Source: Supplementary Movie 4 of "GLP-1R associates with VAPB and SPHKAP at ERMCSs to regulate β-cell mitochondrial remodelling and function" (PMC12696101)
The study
The authors use rat INS-1 832/3 insulinoma β-cells and mouse and human islets to ask how the GLP-1 receptor, activated by the agonist exendin-4, signals inside the cell and whether this affects mitochondrial shape, turnover and function.

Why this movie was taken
It is the vehicle (no agonist) control of a pair; the companion movie shows cells given exendin-4. The cells are live INS-1 832/3 cells with their own GLP-1 receptor, without gene knockdown. Red is mCherry-Drp1, a tagged mitochondrial fission protein; blue is mito-BFP, which marks mitochondria. Single-panel time-lapse confocal imaging, 36 frames, one every 6 s, starting 60 s after vehicle was added, so about 3.5 min of real time; played at 5 frames per second. No clock or scale bar is visible in the frames seen, and the pixel size is not given.

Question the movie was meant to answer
Where is Drp1 relative to the mitochondria in vehicle-exposed cells, and do its distribution or the mitochondria change over these minutes?

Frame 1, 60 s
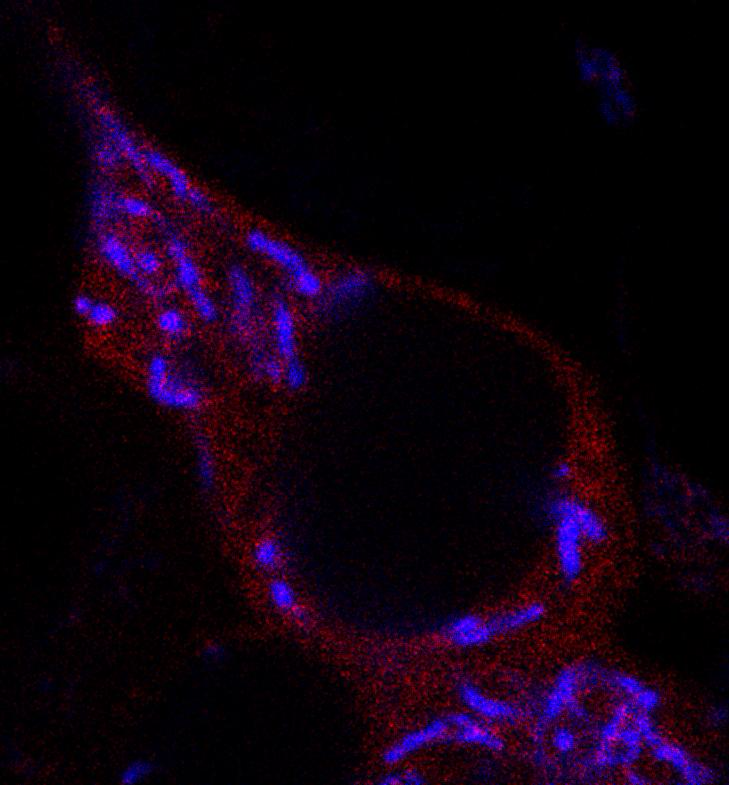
This β-cell makes ATP from glucose in its mitochondria, and that ATP couples glucose to insulin release, so the shape and turnover of the mitochondrial network matter to its job. Drp1, a dynamin-family GTPase, normally cycles between a cytosolic pool and the outer mitochondrial membrane, where adaptors such as Mff recruit it; it assembles into rings that constrict the organelle, often where ER crosses it. In other work, PKA phosphorylation of Drp1 at the site equivalent to human Ser637 restrains fission, which gives a cAMP-raising receptor like GLP-1R a plausible route to this machinery. Here the receptor has received only vehicle, so the movie tests the cell's baseline behaviour.

At 60 s most mCherry-Drp1 is cytosolic: it fills the cytoplasm as a fine haze, including the thin rim around the large dark nucleus, which excludes it. Some Drp1 signal overlaps mitochondria, at the short rounded ones and the bent one in the tapered end of the cell, but bright, discrete fission-like foci are not obvious. Mitochondria marked by mito-BFP are a mixture of short rods and dots, crowded in the tapered cytoplasm and sparse beside the nucleus, with longer, possibly branched ones beyond its opposite side, perhaps in an adjoining cell. Some dots may be tubules crossing the optical section, so one frame cannot show that fission made them.

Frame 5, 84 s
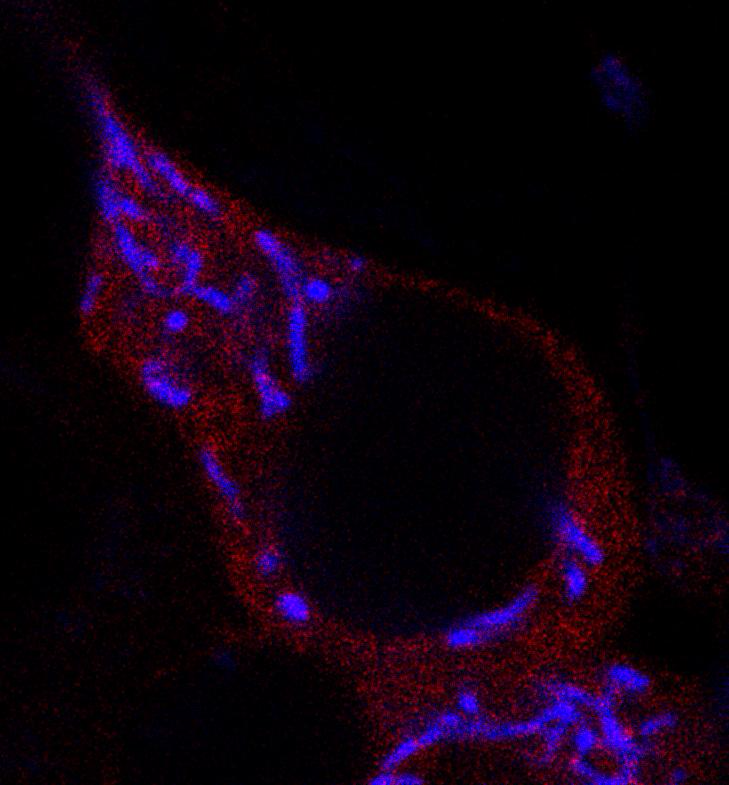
The β-cell is remodelling its mitochondria at baseline, within seconds, while its Drp1 stays mostly cytosolic. The forked mitochondrion beside the nucleus offers one possible division: its longer arm narrows by 78 s, and at 84 s a short piece lies apart from the remaining rod. No Drp1 focus stands out at that gap, but a small ring assembles and disperses quickly enough to be hidden by the haze or missed at 6 s sampling, and the connecting segment could simply have tilted out of the optical section.

Elsewhere mitochondria come together. In the tapered cytoplasm, a rod near the plasma membrane and another beside the nucleus now meet end to end, and beyond the nucleus a longer continuous tubule comes into view. Contact is not proof of fusion, which would need mixing of matrix contents. Motor transport along microtubules probably brings such ends together. Breaks and joins in the same interval suggest ongoing turnover of connections, with no clear drift toward fragmentation or elongation.

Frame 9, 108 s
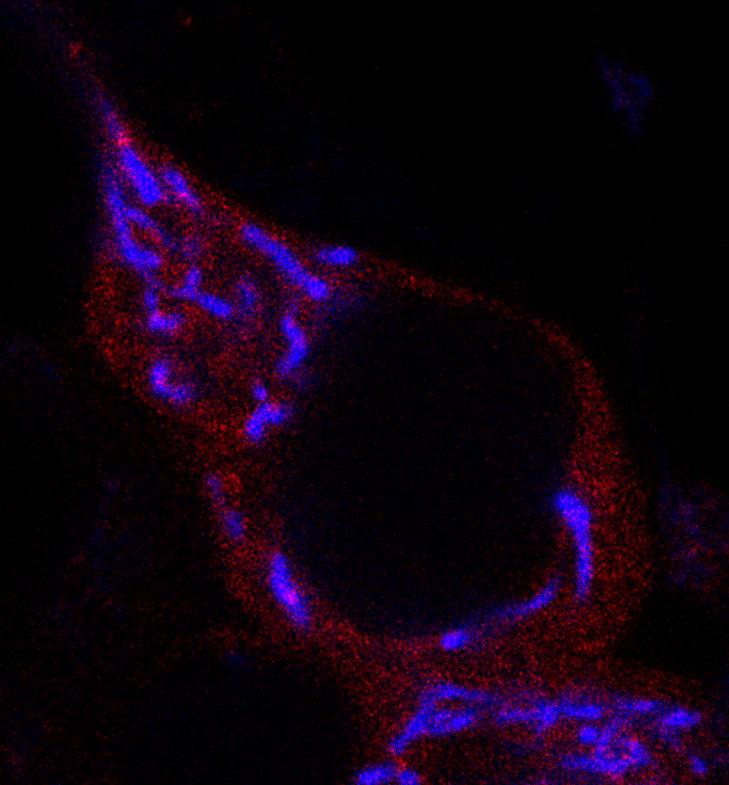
The β-cell keeps rewiring its mitochondria, and the division I proposed at 84 s now looks doubtful: the two pieces beside the nucleus stay apart through 96 s, meet at 102 s and form one continuous rod by 108 s. Either a thin bridge had left the optical section, or separate ends fused again; mito-BFP alone cannot distinguish these.

The small branched mitochondrion between taper and nucleus is a better place to look for Drp1 at work. A compact mCherry-Drp1 spot sits in its branched body at 90 s and most clearly at 102 s, about 2.5 times the typical cytoplasmic level. By 108 s the spot has weakened and the upper arm is pinched into a dot. That could be constriction by Drp1, but the dot still almost touches its neighbour. In U2OS cells only a few per cent of Drp1 puncta led to fission within 10 min (PMC4755738), so recruitment without division would be ordinary.

The end-to-end contact in the taper proves temporary: the upper rod touches the round mitochondrion by 96 s, then loses the lower rod by 108 s. Two dots beneath the nucleus become one Drp1-enriched rod. Drp1 remains mostly cytosolic overall, with another patch over mitochondria at the tapered tip by 108 s.

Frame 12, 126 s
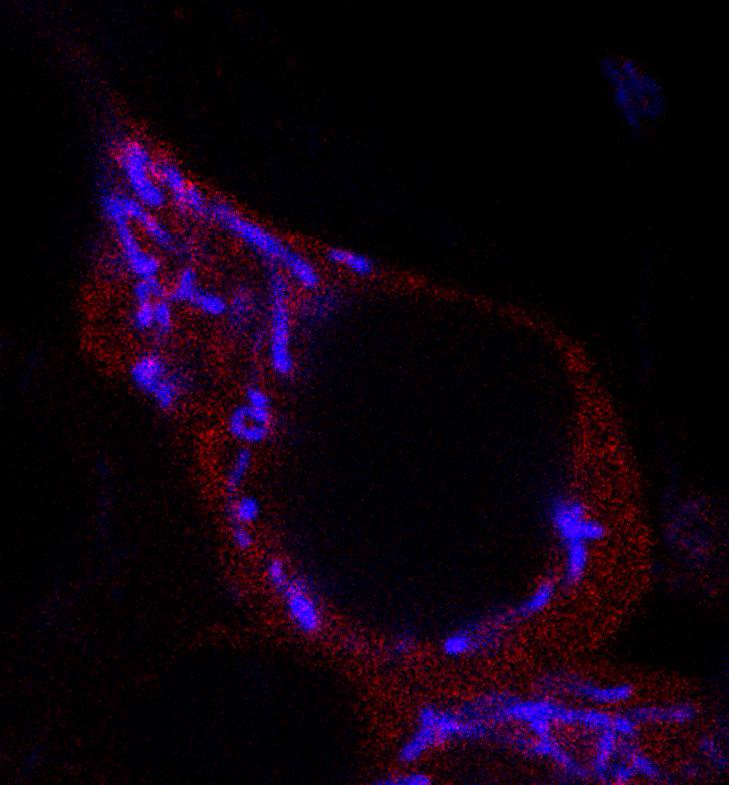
The β-cell continues to reshape and reconnect its mitochondria, with no net drift toward fragmentation. Beside the nucleus, the dot pinched off at 108 s touches its neighbour again by 114 s, so that possible division is unproven. The larger piece straightens, compacts by 120 s and appears as a small ring by 126 s. It has probably curled on itself, or an existing loop has turned face-on. In other work, stressed cells form such rings, but maturing osteoblasts also make them (PMC11371665), so one ring is not evidence of stress here.

Just above it, the bent mitochondrion straightens and extends a faint upper end toward the long submembrane rod. That rod also reaches toward its neighbour in the taper, nearly closing the gap by 126 s. Motor pulling along microtubules could produce both, although whether the membranes fuse is unknown. Across the nucleus, the thick mitochondrion puts out a short side branch by 126 s.

Drp1 stays largely cytosolic, but it is building up on the mitochondria of the tapered tip. The compact patch there peaks at 114 s and then spreads, while Drp1 over tip mitochondria rises to about 1.7 times the cytosol beside them at 126 s, from about 1.3 at 60 to 84 s. No division is resolved there. That does not exclude fission, because in other cells a Drp1 punctum preceded division by 76 s on average (PMC4755738).

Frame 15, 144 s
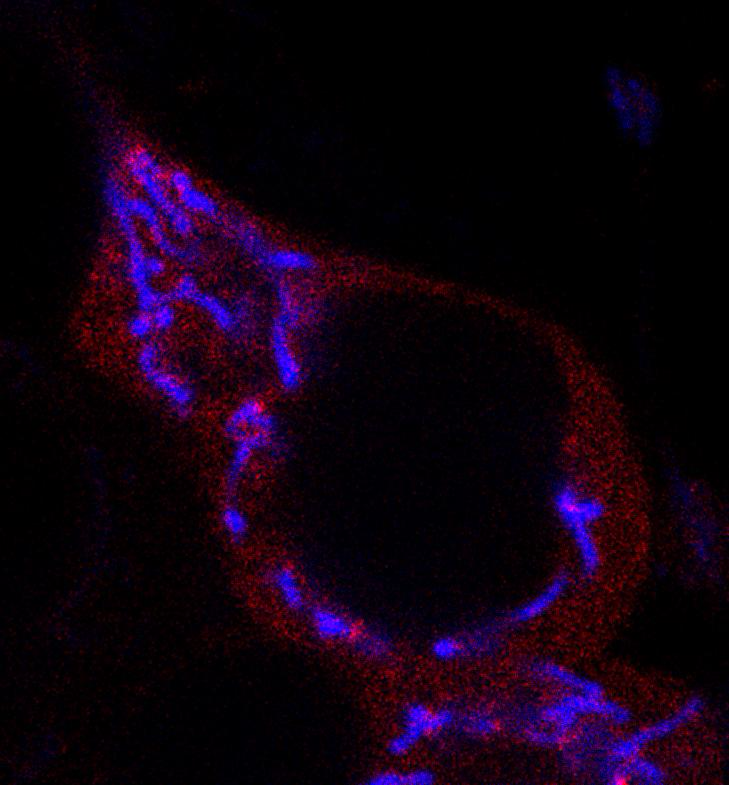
The β-cell's Drp1 now concentrates at several mitochondrial sites at once, though most of it remains cytosolic. The strongest site outside the tapered tip is the looped mitochondrion beside the nucleus: mCherry-Drp1 gathers at its upper edge at 138 s, next to a faint upward extension, and is still there at 144 s at nearly three times the typical cytoplasmic level. The loop compacts at 132 s, reopens by 138 s, then appears joined to a tail at 144 s, which favours a flexible, looped tubule over a stable, closed ring. Drp1 may be assembling on its curved membrane, with no division at the spot so far.

Also at 144 s, a compact spot sits beneath the nucleus, where a bright mitochondrial body meets a fainter tail. It is seen in only one frame and the tail has only just come into view, so fission there remains a guess. Another bright spot, at a mitochondrion in the adjoining cytoplasm, is present from 132 to 144 s, and the tip mitochondria stay enriched.

In the taper, the forked mitochondrion comes to meet the long tubule, while the adjoining network looks more broken up, perhaps partly from defocus. Reshaping continues without a consistent shift toward fragmentation.

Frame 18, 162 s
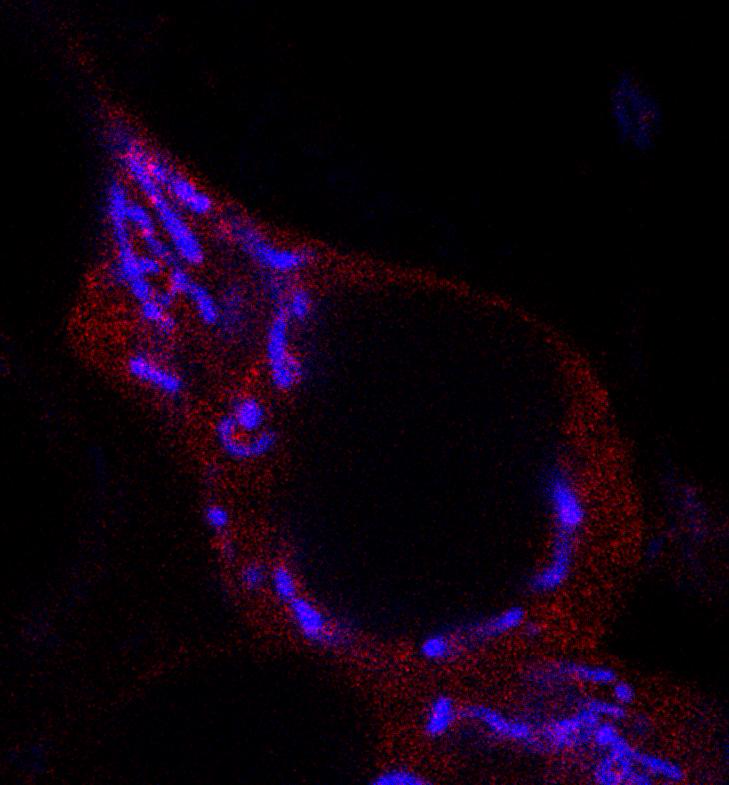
The β-cell's looped mitochondrion opens on the side where Drp1 had gathered. The mCherry-Drp1 spot at its upper edge persists through 150 and 156 s, at least 18 s in all, while the loop loses its visible tail, closes into a ring and then flattens. By 162 s the spot has weakened and the ring is an open arc beside a bright body. Drp1 could have cut the loop, but an unproven closure could also have slipped apart, or the tubule could have twisted out of the optical section.

The compact spot beneath the nucleus behaves differently. It has dispersed by 150 s, while the mitochondrial body keeps its faint tail and by 162 s meets the rod beside it end to end, which weakens the fission reading there. The bright spot in the adjoining cytoplasm lasts until 156 s, then disappears, possibly by leaving the field.

The tubule under the nucleus shows how easily breaks can be misread: its middle fades until it resembles two dots at 156 s, then a continuous rod returns by 162 s, probably as it moves through the optical section. Nearby, the side branch folds back along its parent mitochondrion. Tip mitochondria are now near their Drp1 peak, almost twice the cytosol beside them, yet most Drp1 in the cell is still cytosolic and there is no net fragmentation.

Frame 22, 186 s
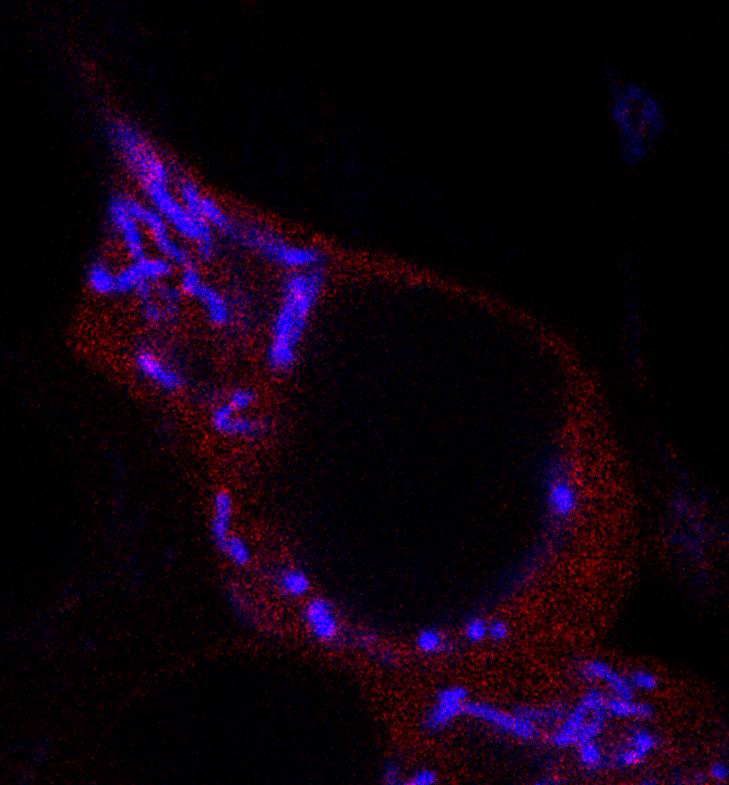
The β-cell continues to balance apparent breaks with joins, and most of its Drp1 remains cytosolic. The open arc and bright body beside the nucleus meet at 168 s and form one hook by 174 s, weakening the fission reading from 162 s. Nearby, a rod and small dot become one straight mitochondrion, while in the adjoining cytoplasm a short rod meets the long tubule and stays joined from 174 s, longer than many earlier contacts, so fusion is plausible but unproven. At the taper's edge, a bulb-tipped arm toward the plasma membrane is present at 186 s but not at 180 s. Motor pulling could have drawn it out, or a separate round mitochondrion may have come into the section and touched.

The tubule under the nucleus resolves into dots from 168 s, three by 186 s. Fission is possible, though this tubule has faded and returned before. The thick mitochondrion across the nucleus shrinks to a dot with a faint tail, suggesting defocus.

Drp1 is brightest on mitochondria at the tapered tip, where a patch at 174 to 180 s reaches about three times the typical cytoplasmic level before weakening by 186 s. It also marks one end of a short rod in the taper from 168 s. Neither site shows a resolved division, consistent with non-dividing recruitment.

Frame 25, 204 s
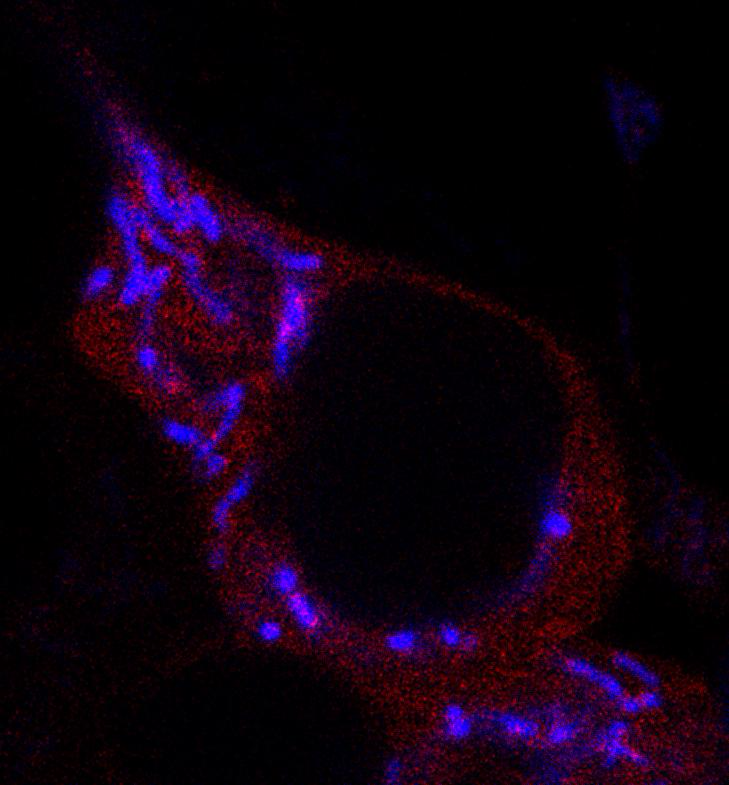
The β-cell offers another fission candidate, in the taper. The bulb at the end of the arm reaching toward the plasma membrane is separate by 192 s and still apart at 204 s, while the arm draws back. No Drp1 focus marks the gap, so a ring could have been missed. Bulb and arm were joined in only one frame, at 186 s, so a separate mitochondrion that briefly touched is equally possible. Beside the nucleus, a slender rod narrows near its lower end and leaves a fading piece by 204 s, so tilt out of focus remains likely there.

Drp1 concentrates elsewhere. On the thick rod between taper and nucleus, patches are just above twice the typical cytoplasmic level from 186 s and about 2.5 times at 204 s, without a split. A spot also appears at 198 s where an arriving mitochondrion touches the hook, then disperses by 204 s as they form a branched or crossed shape. Another lies near the contact between the two bodies under the nucleus. The tip mitochondria, in contrast, lose much of their earlier enrichment.

In the adjoining cytoplasm, the rod and long tubule that met at 174 s are apart by 204 s, weakening the fusion reading. Drp1 stays mainly cytosolic.

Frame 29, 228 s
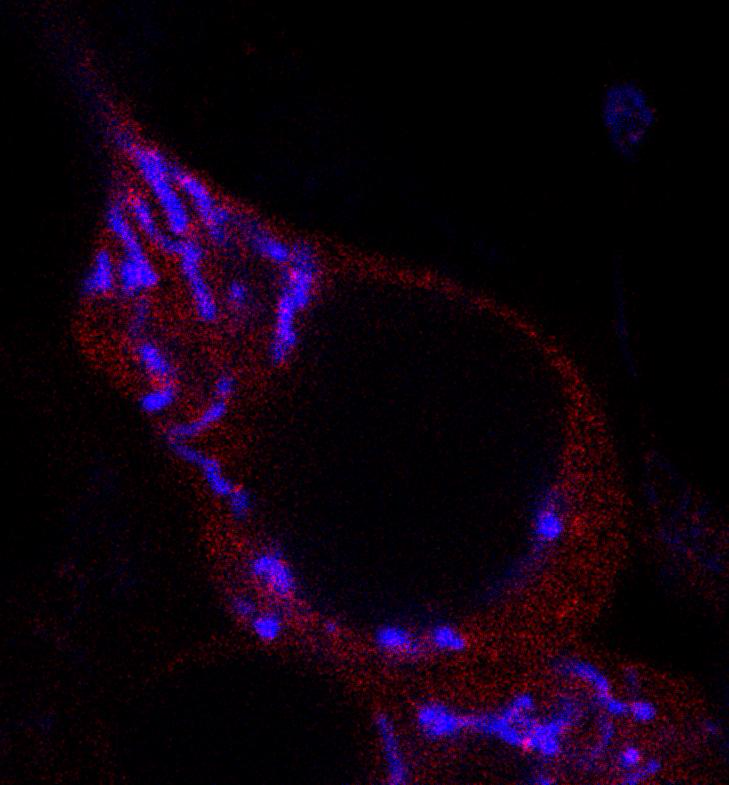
The β-cell swaps mitochondrial partners beside the nucleus. The rod that had arrived at the hook touches it at 210 s, leaves by 216 s and meets a mitochondrion higher in the taper by 228 s, so their earlier contact was probably brief. The hook straightens and stretches toward the plasma membrane, while the slender rod below curls, uncurls and climbs to meet it, and by 228 s they form one V-shaped line. Opposing motor pulls could do this; fusion is unproven. Under the nucleus, two bodies also come together as one.

The bulb near the plasma membrane is still distinct, but the gap to its neighbour partly refills at 222 s, so the two may be touching again and the fission case from 204 s is not strengthened.

Drp1 is still mostly cytosolic. Its enrichment on the thick rod between taper and nucleus shifts along the rod without a split. That rod shows a small open loop at its upper end at 216 s, then two limbs lying side by side at 222 to 228 s, so it is either a folded tubule or two overlapping mitochondria. In the adjoining cytoplasm, separate pieces line up into a long tubule by 222 s, then a branched cluster with a Drp1 spot at 228 s, with no division visible there.

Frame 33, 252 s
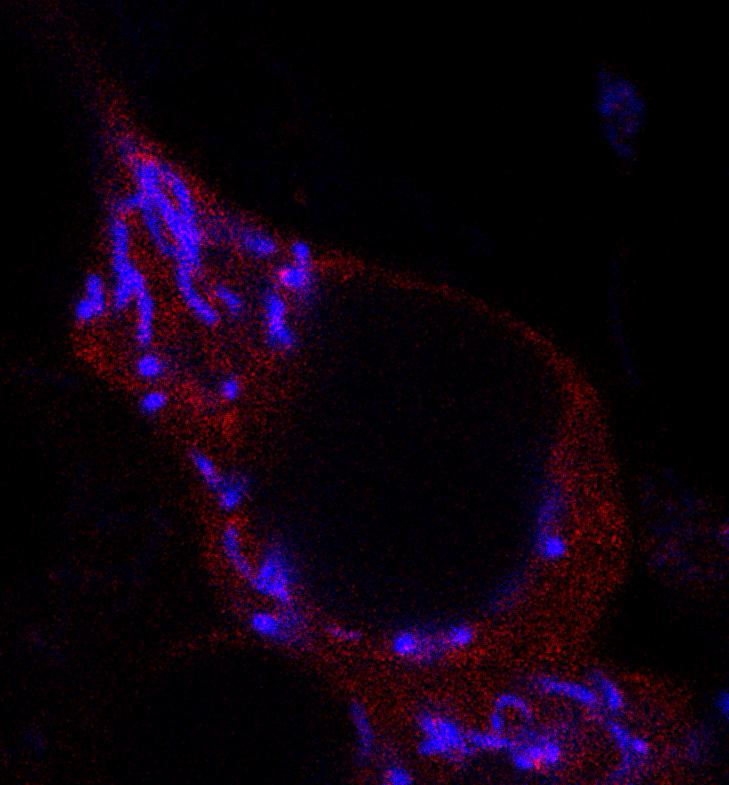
The β-cell shows a Drp1-marked gap, though sliding apart explains it as well as fission. On the thick rod between taper and nucleus, mCherry-Drp1 stays enriched near the upper end; by 246 s a gap opens just below, and at 252 s the pieces remain apart with Drp1 on the upper one. Drp1 left on one daughter would look like this. However, two limbs lie side by side there at 228 to 234 s and shift end to end by 240 s, so overlapping mitochondria may simply have separated.

The V-shaped line opens by 234 s, but not at its vertex. The middle of the upper arm is lost from view: a dot stays behind, while a short piece remains against the lower arm. Brief contact, defocus or a break at a new place could all produce this, the last being a partner exchange. The lower arm straightens to reach a round mitochondrion by 240 s, then withdraws toward the nucleus's underside. In the taper, one mitochondrion extends an arm to another round body by 240 s, but a gap returns by 252 s.

Drp1 is brightest at the tapered tip, over three times the typical cytoplasmic level at 240 s, and in the adjoining cluster, where a spot persists without a resolved split. Most Drp1 remains cytosolic, with no net fragmentation.

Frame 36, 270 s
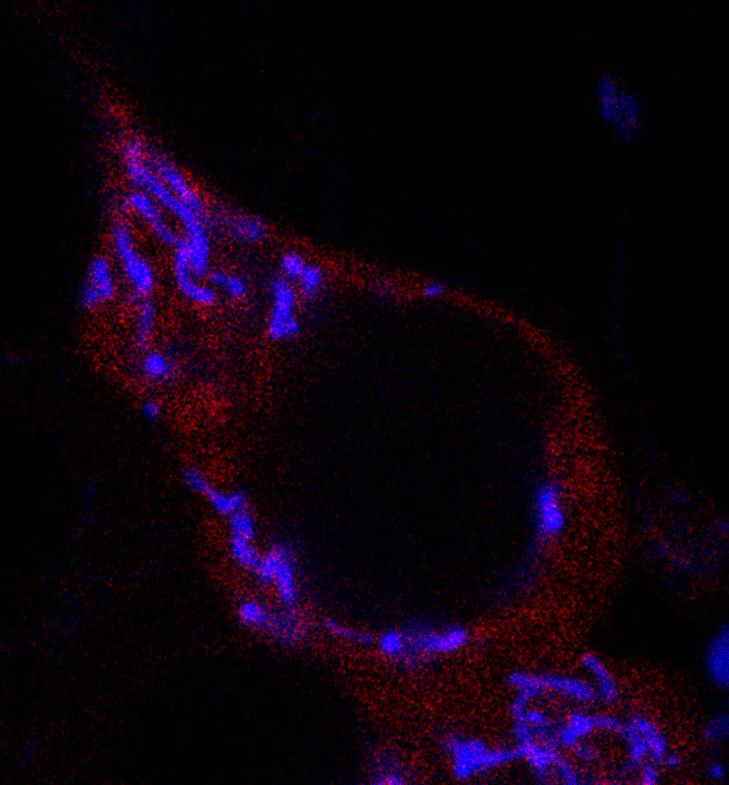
The β-cell ends the recording still exchanging mitochondrial contacts, with Drp1 mainly cytosolic. The Drp1-marked division candidate between taper and nucleus stays unresolved: at 258 s the upper piece bends with its Drp1-rich end almost touching the lower rod, then by 264 s it looks like two small lobes and the Drp1 enrichment weakens. At 270 s a lobe all but touches the rod, so sliding of neighbours now seems at least as likely as fission.

Joining continues elsewhere. The tubule in the taper reaches the round mitochondrion again by 264 s, and the link thins by 270 s. Beside the nucleus, separate pieces meet in a zigzag chain at 270 s, and the adjoining network looks more connected as its Drp1 spot disperses. Across the nucleus, the dot regains a thick rod shape, supporting earlier defocus.

Over these 3.5 minutes, vehicle-exposed cells show constant remodelling without net fragmentation and no lasting cell-wide move of Drp1 onto mitochondria. Locally it does build up, for tens of seconds on single mitochondria and, waxing and waning, for most of the recording at the tapered tip, which is still enriched at the end.

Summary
Drp1 cycles between the cytosol and mitochondria, where adaptors let it assemble and constrict the membrane. Fission, fusion and motor transport together set the shape of the network that supplies ATP for insulin release. From 60 to 270 s after vehicle, this β-cell kept most mCherry-Drp1 cytosolic while its mitochondria moved, bent and exchanged contacts within seconds. Several apparent divisions reversed: pieces beside the nucleus rejoined by 108 s, and the tubule beneath it broke up and returned by 162 s. A branched mitochondrion with a Drp1 spot at 90 and 102 s pinched by 108 s, gave rise to a ring at 126 s, gathered Drp1 at its edge from 138 to 156 s, opened on that side by 162 s and was a hook by 174 s. Other fission candidates are a bulb apart from its neighbour at 192 to 216 s, joined to it in only one earlier frame, and a gap beside Drp1 at 246 to 252 s, where two limbs had lain side by side. None is proven. Short and long mitochondria coexisted throughout, without clear net fragmentation.

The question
The movie answers the question partly. Drp1 is mainly cytosolic and excluded from the nucleus; about a quarter of its signal lies over mitochondria, which cover about a fifth of the cell area. Signal over mitochondria is roughly 1.3 to 1.4 times that in the cytosol, with no sustained cell-wide shift, although some crosstalk from mito-BFP cannot be excluded. Local spots come and go, lasting one frame (144 s) to tens of seconds (138 to 156 s), and the tapered tip stays enriched for much of the movie. Mitochondria change continually in position and connection, but not clearly toward fragmentation or elongation. Cytosolic haze may hide small Drp1 assemblies, 6 s sampling may miss them, and a single optical section cannot separate division from tilt. With no frames before vehicle and mainly one cell, the movie cannot isolate a vehicle effect. In the exendin-4 companion, Drp1 already forms more and brighter foci at its first frame (5 to 16 per frame against 0 to 5 here, after matching for magnification), but that is one cell against another and its starting state is unknown.

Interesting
Drp1 over tip mitochondria rises from about 1.3 times the adjacent cytosol at 60 to 84 s to almost 2 at 150 to 162 s, falls by 210 s and partly recovers, without a resolved division. Neither the nearby cytosol nor mito-BFP rises with it, which argues against simply more material in the light path. It could be a local reserve of non-dividing Drp1. Confidence in the enrichment is moderate and in its meaning low; imaging endogenously tagged Drp1 in 3D with an ER marker would test it.

Mitochondrial ends often meet and part within tens of seconds, and the V-shaped line of 228 s opened away from its point of contact. These could be brief fusions that share contents, or mere touching. I am confident of the apparent contacts, but not of fusion; photoactivating a matrix fluorophore in one partner would show whether contents mix.

Mitochondria stay crowded in the taper but sparse in the broad cytoplasm across the nucleus, which contains abundant Drp1. Microtubule organisation may place them there, perhaps near sites of ATP demand. The asymmetry is clear in this section, but its cause is a guess; 3D imaging of microtubules and insulin granules, with brief nocodazole treatment, could test it.

